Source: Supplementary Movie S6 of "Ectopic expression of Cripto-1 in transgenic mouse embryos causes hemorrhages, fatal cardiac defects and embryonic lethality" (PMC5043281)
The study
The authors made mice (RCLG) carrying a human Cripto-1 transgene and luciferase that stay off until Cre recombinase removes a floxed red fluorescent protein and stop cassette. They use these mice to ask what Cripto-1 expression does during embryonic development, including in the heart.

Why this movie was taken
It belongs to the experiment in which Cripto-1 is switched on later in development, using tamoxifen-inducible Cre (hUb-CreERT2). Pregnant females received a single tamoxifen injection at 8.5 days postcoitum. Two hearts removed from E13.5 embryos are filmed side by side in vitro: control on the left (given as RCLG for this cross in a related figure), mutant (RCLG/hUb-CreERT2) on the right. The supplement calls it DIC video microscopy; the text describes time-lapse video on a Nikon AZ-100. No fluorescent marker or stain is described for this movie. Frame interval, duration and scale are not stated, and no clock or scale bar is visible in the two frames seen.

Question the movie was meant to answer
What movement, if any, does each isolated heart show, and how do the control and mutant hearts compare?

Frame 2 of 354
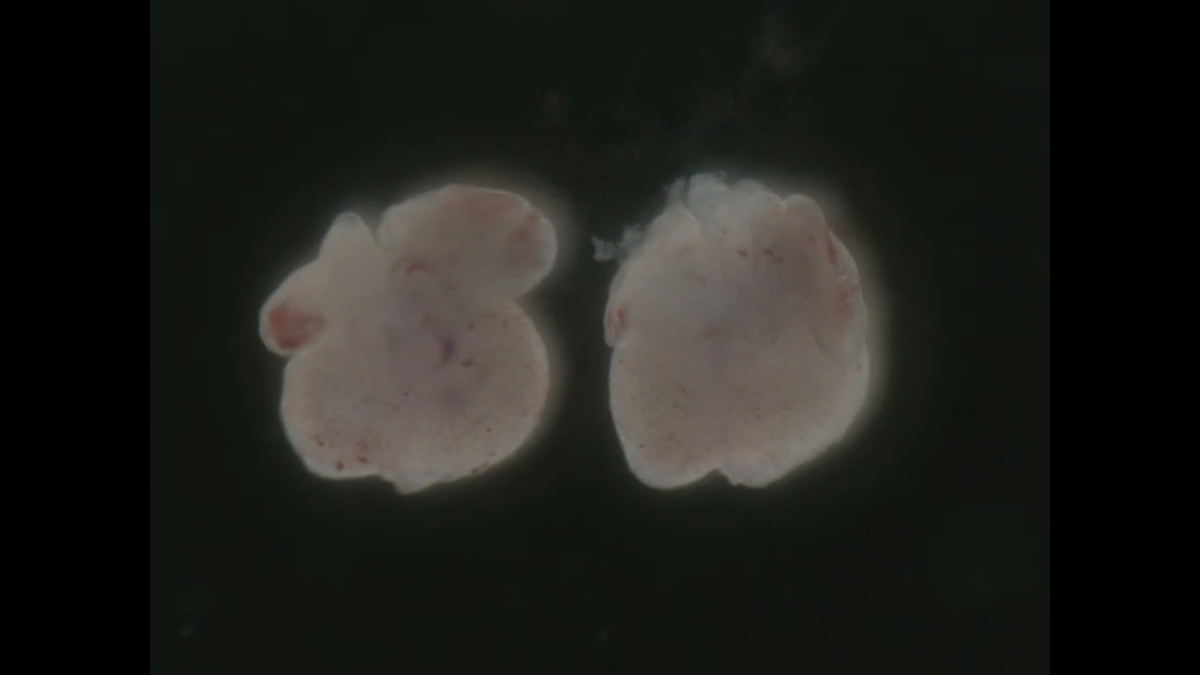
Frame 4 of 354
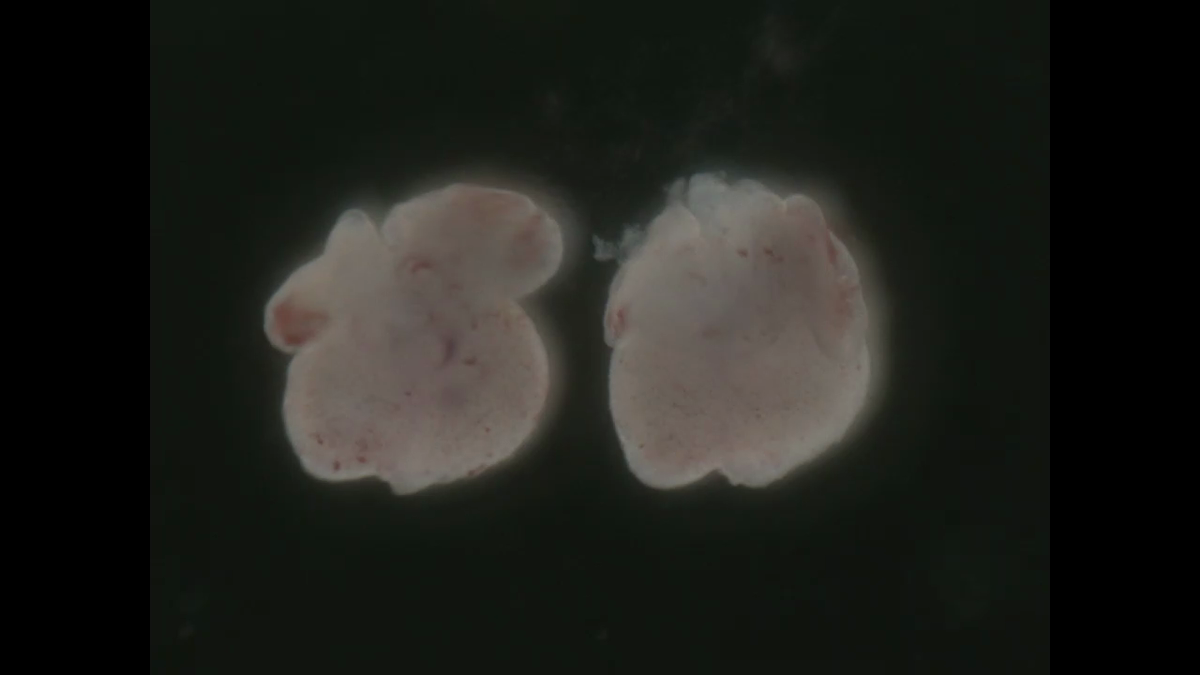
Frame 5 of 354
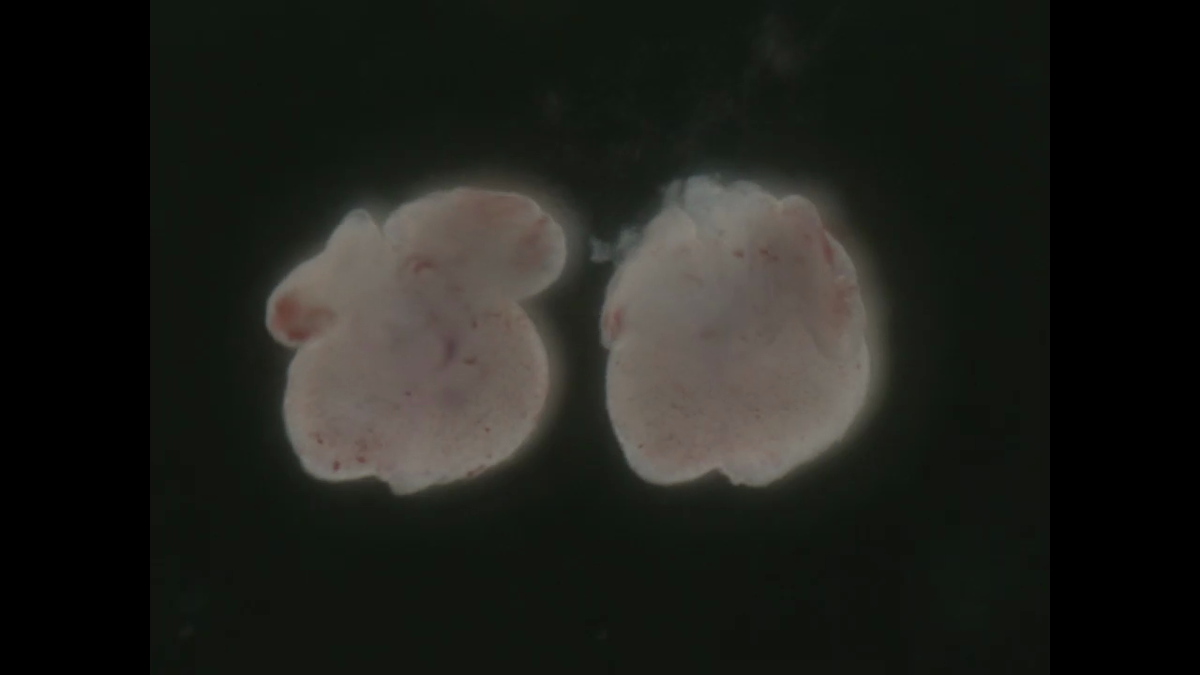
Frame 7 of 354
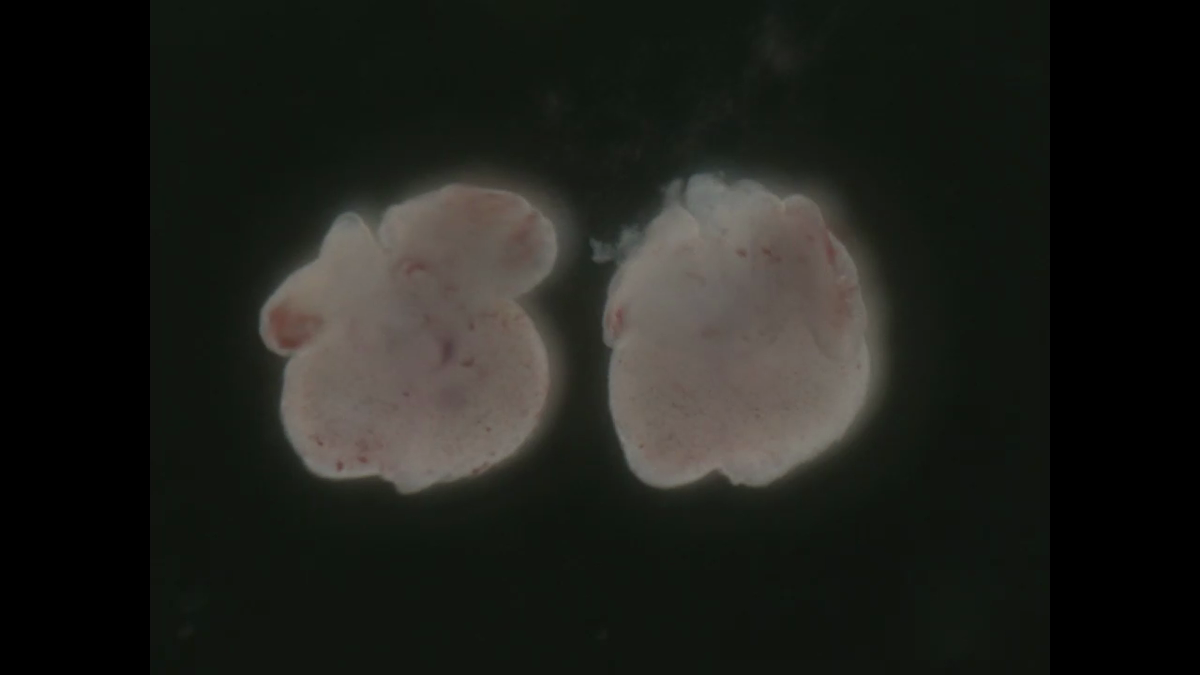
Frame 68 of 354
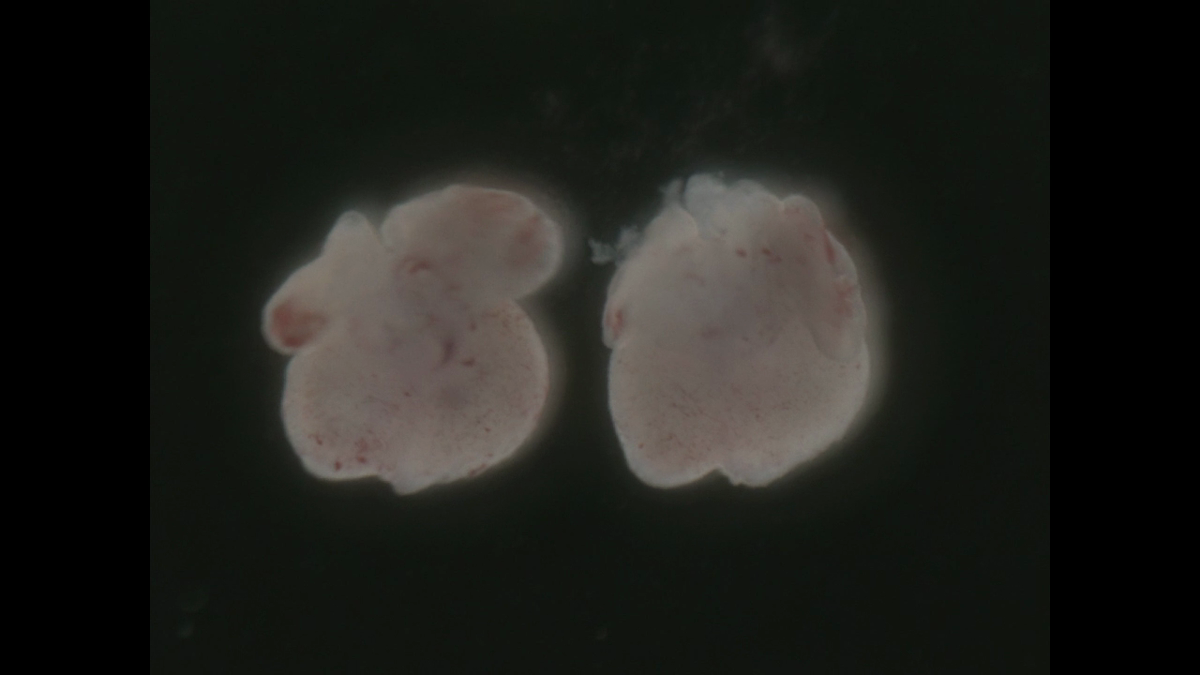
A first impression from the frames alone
Control passes from short grouped beats (4:3-like) through a longer group (6:5-like) to one-to-one conduction as its atrial interval lengthens. The notes treat the early pauses and the later steady rhythm separately. The kymograph suggests an ordered sequence: clear groups of three strokes ending near frames 28, 74 and 95, a group of five ending near 128, then a long uninterrupted run from 138. One atrial lift is dropped per pause, so this reads as 4:3, then 6:5, then 1:1. The atrial interval lengthens from about 5.3 to 5.8 frames over the same period. Such a staircase is expected when a junction with a long recovery time is driven just above, then just below, its following rate (established knowledge). That would make the dropped beats a rate-dependent limit of the junction and not random failure. The group of five strokes at about 39 to 53 breaks the sequence, but lies where frames may be missing. Recovery of the junction after dissection could give the same sequence without any effect of rate.

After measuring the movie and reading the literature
Isolated embryonic heart skips beats by recovery time
In one isolated control mouse embryo heart, ventricular beats follow the atrial beats later and later and then miss one, in repeating groups, and whether a beat gets through goes with how long the ventricles have had to recover.

What is missing comes first. This is one heart, filmed by motion alone at about five frames per beat, without clock, pacing or electrical record. The cause of the skipped beats is therefore inferred.

What is seen is clear. The paper says the control hearts beat regularly, but this one does not. At frames 10, 31, 77, 98 and 131 the atria lift and no ventricular stroke follows. In all five cases the next lift comes without a pause. The beats form groups of 3, 5, 3, 3 and 5 strokes, and then every lift from 136 to 217 conducts.

In four of four clean groups the delay from lift to stroke grows before the miss, for example 1.80, 2.05, 2.30 frames. Five of five clean pauses are shorter than the two atrial intervals they span, as Wenckebach block requires. A cruder spline timing shows no steady rise in any of three 4:3 groups. I rely on the template fit because delays and recoveries from separate image features still correlate (-0.86, -0.94), while simulated fixed delays do not (-0.08 to -0.25).

Recovery time, from the last stroke to the next lift, sorts the outcomes. At or below 3.10 frames, 10 of 13 lifts fail; above it, 46 of 46 conduct. A delay curve fitted after frame 137 plus one tuned threshold reproduces 58 of 58 outcomes. Small changes in threshold lower this to 50-56, and calling every lift conducted gives 48, so it shows consistency, not blind prediction.

The first reader's staircase is only partly right. A group of five precedes two 4:3 groups; its timing is spoiled by probably missing frames, but the count stands. The atrial interval does lengthen, from about 5.3 to 6.3 frames, while the mutant heart in the same field does not slow. Yet 1:1 conduction starts at intervals near 5.3, before clear slowing. Atrial slowing is my preferred reason for lasting 1:1 conduction, but recovery of the junction after dissection remains possible. Two measures of drift in the junction disagree in sign and are small.

The pattern was not found in any of five other movies, of which none is a fair test. Figure 5 and the supplement text show no beat record; supplementary figure pages were not viewed.

The nearest paper opened reports AV block in 58% of isolated wild-type E12.5 hearts, ascribed to handling. What is left is one new case of a textbook rhythm and a correction to "regular". A likely precedent, PMC2908293, could not be read.

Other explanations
1. Junction recovering after dissection at unchanged rate. For: conduction improves with time; 1:1 starts before clear slowing; early delays lie 0.06 frame above the late curve. Against: that offset is within scatter (sd 0.10, n=17), and the regression time term goes the other way (+0.05 to +0.08 frame per 100 frames, SE about 0.02). These two measures disagree in sign, so a small shift either way is not excluded. About 0.25 as the main cause of the change to 1:1.

2. Random or fixed-delay (type II) dropout. Against: 5 of 5 short pauses, and constant-delay simulations that lack the trend. For: the spline timing. About 0.05.

3. Atrial pause. Against: lifts continue through 5 of 5 clean blocks. About 0.01.

4. Lost frames. Likely at 39-53; elsewhere they do not explain lone lifts. About 0.03 for the whole pattern.

5. Apparent delay set by filling or wall mechanics. Not excluded as a contributor; missing strokes cannot arise this way. About 0.05.

6. Lift is passive recoil. Against: lone lifts with the ventricle still. About 0.02.

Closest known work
Nearest opened: PMC4182046. Optical mapping of E11.5-E12.5 mouse hearts; AV block in 58% of wild-type E12.5 hearts, ascribed to experimental manipulation. Same: AV block in isolated normal hearts one day younger. Left as new: grouped beats and a delay-recovery relation from plain motion at E13.5, in one heart.

PMC13043103 (opened): second- and third-degree block in Lefty1 mutants at E12.5 (1 of 9 each), 0 of 12 controls. Differs: mutant cause.

PMC11427115 (opened): AV delay in perfused late chick hearts; no Wenckebach passage found.

PMC6331446 (opened): conduction mapping in embryonic mouse; no rate-dependent block in the passages. It cites PMC2908293 on AV conduction and arrhythmias in embryonic mouse hearts, which is not in the open collection and may be a closer precedent.

PMC3439475 (opened): no relevant passage.

PMC11604727 (not opened; abstract): group beating in isolated frog heart, 1873.

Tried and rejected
Spline-peak timing does not show a steady rise in 0 of 3 4:3 groups having it; I relied on the template fit because of coarse sampling, but this counts against. Clean staircase order rejected. Frame-rate drift as the cause of atrial lengthening rejected using the mutant heart as second clock. Delay against the immediate atrial interval: no relation. Repeats in S1-S4: not readable. S7: no separable atrial signal strong enough for a test.

